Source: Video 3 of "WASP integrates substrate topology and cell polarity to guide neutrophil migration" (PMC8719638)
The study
The authors use differentiated human HL-60 cells, a neutrophil-like line, to examine where the actin nucleation promoting factor WASP is found in moving cells, how it behaves over time, and what it contributes to migration.

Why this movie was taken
It tests whether integrin-based adhesion to the substrate affects the behaviour of WASP. WASP is tagged with mNeonGreen2 at its own gene and shown in greyscale (brighter means more WASP signal). Imaging is by TIRF microscopy, which shows the cell surface next to the coverslip. Cells are held in a thin preparation between slide and coverslip, where they can migrate without adhesion. Left panel: -EDTA (untreated). Right panel: +EDTA (10 mM), a calcium and magnesium chelator that blocks integrin-ligand binding. The printed clock runs from 0 to 59 s over 120 frames, about 0.5 s apart. Scale bar 5 µm.

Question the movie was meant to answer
How is WASP distributed at the substrate-facing surface over time, and does this differ between cells with and without EDTA?

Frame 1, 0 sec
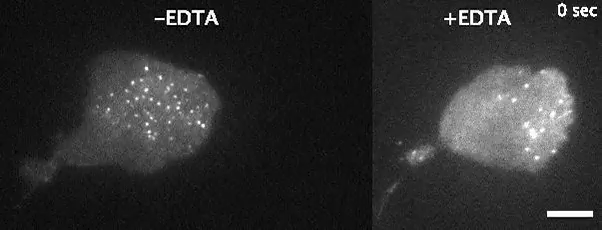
These neutrophil-like HL-60 cells crawl by growing branched actin networks at the front and contracting actomyosin at the rear. WASP drives part of that branching: in other work, Cdc42 and phosphoinositides release its autoinhibition at the membrane, and it then activates the Arp2/3 complex. Integrins normally couple the actin network to the substrate, but confined leukocytes can move without that grip. EDTA removes the divalent cations integrins need to bind ligand, so the comparison asks whether WASP's organisation at the ventral membrane requires adhesion.

Both cells already look polarised, each with a broad body and a narrow trailing tail, so the front probably lies opposite the tail, though one frame cannot show movement. In the untreated cell, WASP gathers into dozens of small, discrete puncta across the central and forward ventral surface, and the tail is nearly free of them. The EDTA-treated cell also forms puncta, fewer here: those in the body lie mostly toward its presumed front, and a separate group sits in a bulb on its tail. Integrin engagement therefore does not seem strictly necessary for WASP to cluster. The haze between puncta is probably cytosolic or dispersed WASP; its greater brightness with EDTA could reflect expression, membrane proximity or display scaling. The puncta could mark endocytic sites, small actin-rich structures or membrane invaginations; their lifetimes and motion should help distinguish these.

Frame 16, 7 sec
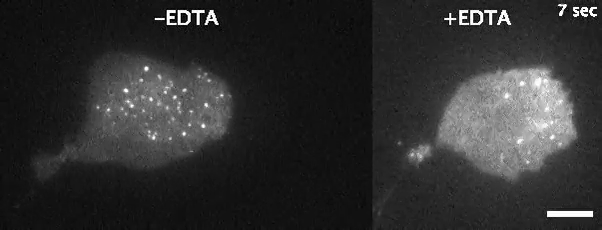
The untreated cell now shows its direction: its front extends by a little over 1 µm away from the tail, and the tail is drawn in behind it. Many WASP puncta meanwhile hold their place on the substrate, including one near the lateral margin that persists throughout, so the cell body advances over them. New puncta appear in the freshly extended front, keeping WASP assembly up with the leading edge.

The EDTA-treated cell behaves differently. Its front ruffles but gains almost no net ground, and its puncta drift toward the tail together at roughly 0.3 µm/s. Some fade on the way while others form near the front. The shared direction suggests that WASP sites ride on a cortical actin network flowing rearward. Without integrin grip, polymerisation and contraction probably drive that flow instead of advancing the cell. Adhesion therefore seems dispensable for forming puncta but important for anchoring them to the substrate. Actin is not labelled here, so the flow is inferred.

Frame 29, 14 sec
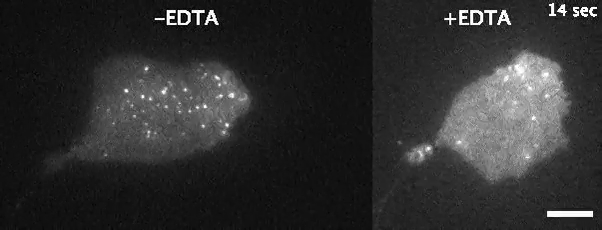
The untreated cell keeps turning actin growth into forward travel: its front advances about 2 µm, mostly in the last few seconds, narrowing to a blunt tip as the tail shortens. WASP puncta in mid-body stay fixed on the substrate, several for the whole interval. Those nearest the rear dim while new ones gather behind the tip, so WASP's pattern moves forward through turnover of sites rather than their transport.

The EDTA-treated cell shifts its protrusive activity to one corner of its front. That corner extends and WASP brightens there in clumps, while the neighbouring margin retracts, so the cell changes shape more than it travels. Behind the front, one punctum stays visible for about 6 s while sliding rearward at roughly 0.25 µm/s, and another fades partway. This supports retrograde flow: the cell still polymerises actin but probably lets the network slip. A faint focus brightens near the tail's neck, so clusters are not confined to the front.

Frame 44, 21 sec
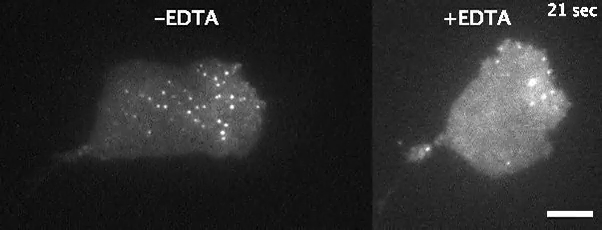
The untreated cell keeps converting actin growth into travel. Its old tip gains only about 1.4 µm, but one shoulder beside it fills out by about 2.5 µm, so the blunt tip broadens into a wide front while the rear of the body draws forward. WASP puncta beside the old tip hold their substrate positions, so the edge outruns them; those farther back dim or disappear. The result is a population concentrated in the front half, with only a few new sites in the fresh protrusion, consistent with anchoring followed by local disassembly.

The EDTA-treated cell pushes its first corner out by a further 2 µm or so, mostly by 18 s, while the opposite flank retracts by nearly 2 µm. WASP at that corner resolves into a row of puncta behind the new protrusion; the row slides rearward at about 0.25 µm/s with its spacing kept, then fades. A second group near the retracting flank brightens and declines, one member drifting about 2 µm in 7 s (0.3 µm/s). From about 20 s, WASP brightens in a patch where a new lobe bulges between the two. The shared drift strengthens the retrograde-flow reading; the shifting patches suggest unstable polarity signals, though cause and effect with protrusion remain unresolved.

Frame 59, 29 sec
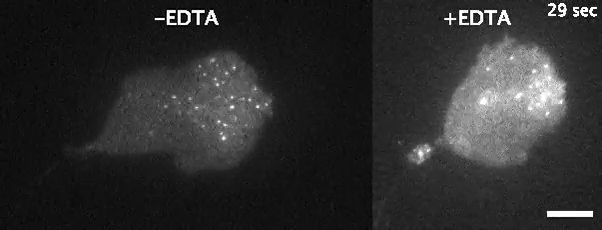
The untreated cell widens its leading region and keeps dragging its rear forward: the tip gains just under 1 µm, while a lobe pushes about 1.5 µm sideways from one flank. That lobe stays almost free of WASP puncta, so visible clusters are not needed at the edge for protrusion. In other work, the WAVE complex drives such lamellipodia and probably does here. Several puncta near the front hold their substrate positions throughout, while those in the rear body fade, including one that first brightens.

The EDTA-treated cell keeps renewing WASP clusters at one side of its front, and they still slide tailward. One travels about 1.4 µm in 4 s, whereas puncta at the neighbouring corner drift at about 0.2 µm/s, so the inferred actin flow is uneven. A fresh focus brightens far behind the front near 28 s, with no clear track leading there, suggesting local assembly. The tail bulb also contains several puncta. Adhesion loss therefore leaves assembly active but poorly anchored.

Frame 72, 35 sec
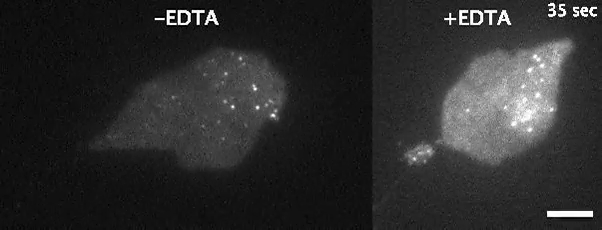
The untreated cell now shortens as it travels: its tail draws in by about 2 µm while its front gains about 1.5 µm, consistent with rear contraction keeping pace with protrusion. WASP thins sharply at the ventral surface, its puncta falling to about half their number at 29 s: most mid-body puncta fade in place, while a few hold their positions near the front and a small group gathers at the tip. Assembly therefore seems to lag behind loss, although bleaching or membrane lifting could contribute.

The EDTA-treated cell swings its protrusion again, pushing out a pointed lobe that gains about 2 µm in the last 2 s, while the front corner it extended earlier retracts by about 1.7 µm. WASP puncta line up behind the new lobe, leaving its tip nearly free of them, and slide tailward together at 0.3–0.4 µm/s. One persists for 6 s and travels about 2.5 µm, strong evidence for shared retrograde transport. A hazy WASP patch forms late beside the slightly retracting flank, so local WASP brightening does not reliably predict protrusion.

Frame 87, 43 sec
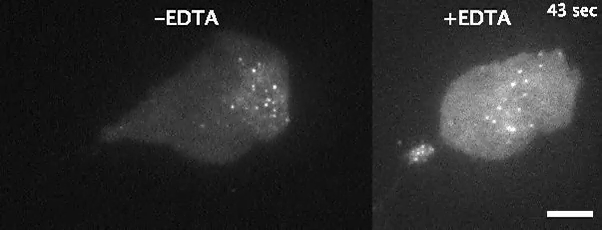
The untreated cell shifts its remaining WASP to the front before rebuilding the array: visible puncta fall further, to about 16 near 38 s, then recover to about 20 by 43 s, the number present at 35 s. Most now crowd behind a flattened leading edge, while the rear half is nearly bare. Several forward sites held their positions for the whole 8 s, and new ones formed between them, so assembly continues even while the array is sparse. The recovery is still too small to exclude bleaching as part of the earlier thinning. The front gains about 0.5 µm at its tip, but a dim, punctum-free lobe spreads nearly 2 µm from one flank as the tail draws in about 1 µm, again separating protrusion from visible WASP clusters.

The EDTA-treated cell broadens its pointed lobe: a second lobe pushes out beside it at about 40 s and the two merge, while the rear stays put. The hazy WASP patch disperses by 39 s, and the flank beside it then advances. Behind the first lobe, three puncta slide about 2.4 µm tailward at 0.3 µm/s with their spacing kept, as expected if they share one slipping actin network. A focus brightening farther back near 42 s suggests assembly continues within that flow.

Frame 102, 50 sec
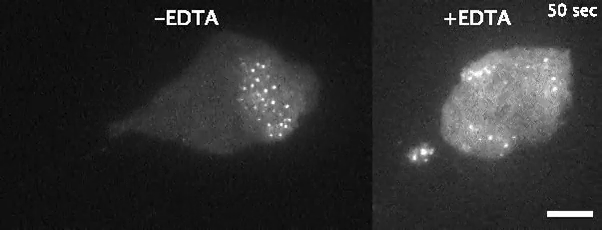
The untreated cell makes its largest advance yet: its front pushes steadily forward by about 3 µm while its tail draws in by about 1 µm. WASP puncta do not travel with that edge. Several hold their positions on the substrate for the full 7 s, and new sites fill in among them, raising the count from about 20 to about 30; the rearmost ones fade. That recovery makes bleaching alone a poor explanation for the earlier thinning. The resulting band now lies behind a dim, punctum-free lamella, so protrusion outruns WASP clustering, and new sites probably need time or a change in membrane or cortex to form.

The EDTA-treated cell redirects protrusion again. A lobe bulges from one front corner near 45 s, then spreads back along the flank, gaining 1–2 µm there while the former front retracts about 1 µm. WASP puncta line up along this flank by 50 s. Pairs near the front and rear both slide tailward at about 0.3 µm/s; the rear pair brightens in transit, then dims. WASP can therefore accumulate at sites already moving with the presumed actin flow.

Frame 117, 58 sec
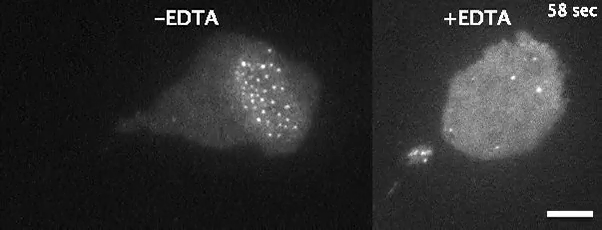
The untreated cell pauses its forward advance and builds up its WASP array instead, from about 30 puncta to more than 40. The front margin stays put while a dim lobe spreads about 1.5 µm from one front corner and the tail draws in by about 1 µm. Existing puncta hold their positions, and new ones fill in among them and at the band's rear border, so new sites are not restricted to the newest membrane.

The EDTA-treated cell pushes a lobe out about 2 µm by 55 s as the adjacent corner retracts and the flank patch disperses. Two forward puncta then slide about 1.7 µm tailward over 6 s (nearly 0.3 µm/s) with unchanged spacing, as a shared actin network would carry them; one brightens late. Other body puncta become few. The rear group dwindles to a single member, which keeps sliding along the rear margin, and a new focus appears nearer the tail just before 58 s. The tail bulb keeps its clusters in place. The array waxes and wanes in both cells, so this turnover cannot be put down to lost adhesion. What differs is anchoring: body clusters slip with EDTA, whereas untreated ones stay fixed.

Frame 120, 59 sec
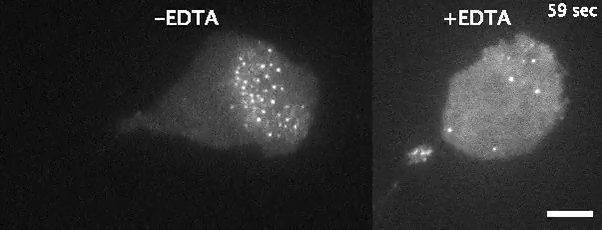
The untreated cell holds its WASP array in place while turning over individual sites. Over this last second or so its outline barely changes and most puncta stay at the same substrate positions. At the rear border of the band, one of the brightest sites dims and several small neighbours sharpen, while a faint focus slightly behind the band brightens. WASP can therefore still be recruited to older ventral membrane, probably wherever local membrane or cortical conditions allow it.

The EDTA-treated cell still recruits WASP as its clusters slip: the two brightest forward puncta move roughly 0.3 µm tailward together, matching the earlier flow, while a faint one emerges near the front. Two foci at the rear margin brighten, so recruitment is not limited to the protruding side. This supports integrin adhesion as dispensable for cluster formation but needed for anchoring clusters in the body, with one cell per condition and actin flow still inferred.

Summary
WASP activates Arp2/3 to branch actin, and integrins can couple that actin to the substrate. In the untreated cell, WASP forms small ventral puncta that hold their substrate positions (typically 0.01–0.03 µm/s) while the cell advances over them. The front gains roughly 10 µm in 59 s and the tail follows. Puncta fade toward the rear and new ones form farther forward, so the pattern advances by turnover. The array thins between 29 and 38 s, then rebuilds from about 43 s into a dense band behind the leading edge by 50–59 s.

The EDTA-treated cell also forms puncta throughout, but most in the body slide tailward together at about 0.2–0.4 µm/s; those in its tail bulb stay put. Its protrusions change direction (a corner at 14–21 s, a pointed lobe at 35 s, a flank at 45–50 s), and the body shifts only about 2 µm, sideways. Probably WASP sites ride an actin network that integrins anchor in one cell and that slips in the other. In Dictyostelium cells detached by EDTA or by loss of talin, cortical actin flows rearward at a similar rate, about 0.35 µm/s, while surface beads do not move (PMC12849310), which favours coupling to the cortex over membrane drift.

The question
The movie answers this partly. WASP is punctate at the ventral surface in both conditions, with puncta at 0 s and still at 59 s, so cluster formation does not seem to require integrin adhesion. Behaviour differs: untreated puncta stay fixed and become front-concentrated (21, 43, 50 and 59 s), whereas EDTA puncta appear in shifting patches and drift rearward. The drift is fastest at 0–7 and 29–43 s (about 0.3 µm/s) and cannot be seen in any single frame. Limits are one cell per condition (a second untreated cell, in Video 1 of the study, also holds its puncta still), no actin or integrin marker, and no proof that adhesion was fully blocked. EDTA could also act through other divalent-cation-dependent processes. Number is weaker evidence than motion: the treated cell has fewer puncta at the start and end, but the gap narrows when the untreated array thins.

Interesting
1. Protrusion without visible WASP clusters. The untreated cell's lobes and front lamella (29, 43 and 50 s) spread nearly punctum-free, so another nucleation factor, perhaps WAVE, may drive the edge; HL-60 cells lacking WAVE show severe polarity and shape defects on adhesive surfaces (PMC6805013). The observation is firm for puncta, but Video 1 shows a thin WASP line at another cell's edge, so dispersed WASP is not excluded. Test: co-image WAVE and actin, and knock out WASP.

2. A stationary tail bulb despite EDTA. It stays in place and keeps WASP puncta from 0 to 59 s while body puncta slip. The untreated cell in Video 1 has a similar WASP-speckled bulb, so the structure itself is not caused by EDTA. Integrin-independent sticking or residual adhesion may tether the cell and limit its travel. I am confident it stays put, unsure why. Test: integrin-blocking antibodies or knockouts, non-adhesive coatings, and severing the tail by laser.

3. Collective loss and recovery of WASP sites. The untreated array falls from about 40 puncta at 29 s to about 16 near 38 s and is back above 40 by 58 s, which argues against bleaching alone. Fluctuating Cdc42 activity, membrane tension or membrane–coverslip contact could cause this. Confidence is high for the event, low for the mechanism. Test: longer movies with a membrane marker, a Cdc42 sensor and tension changes.

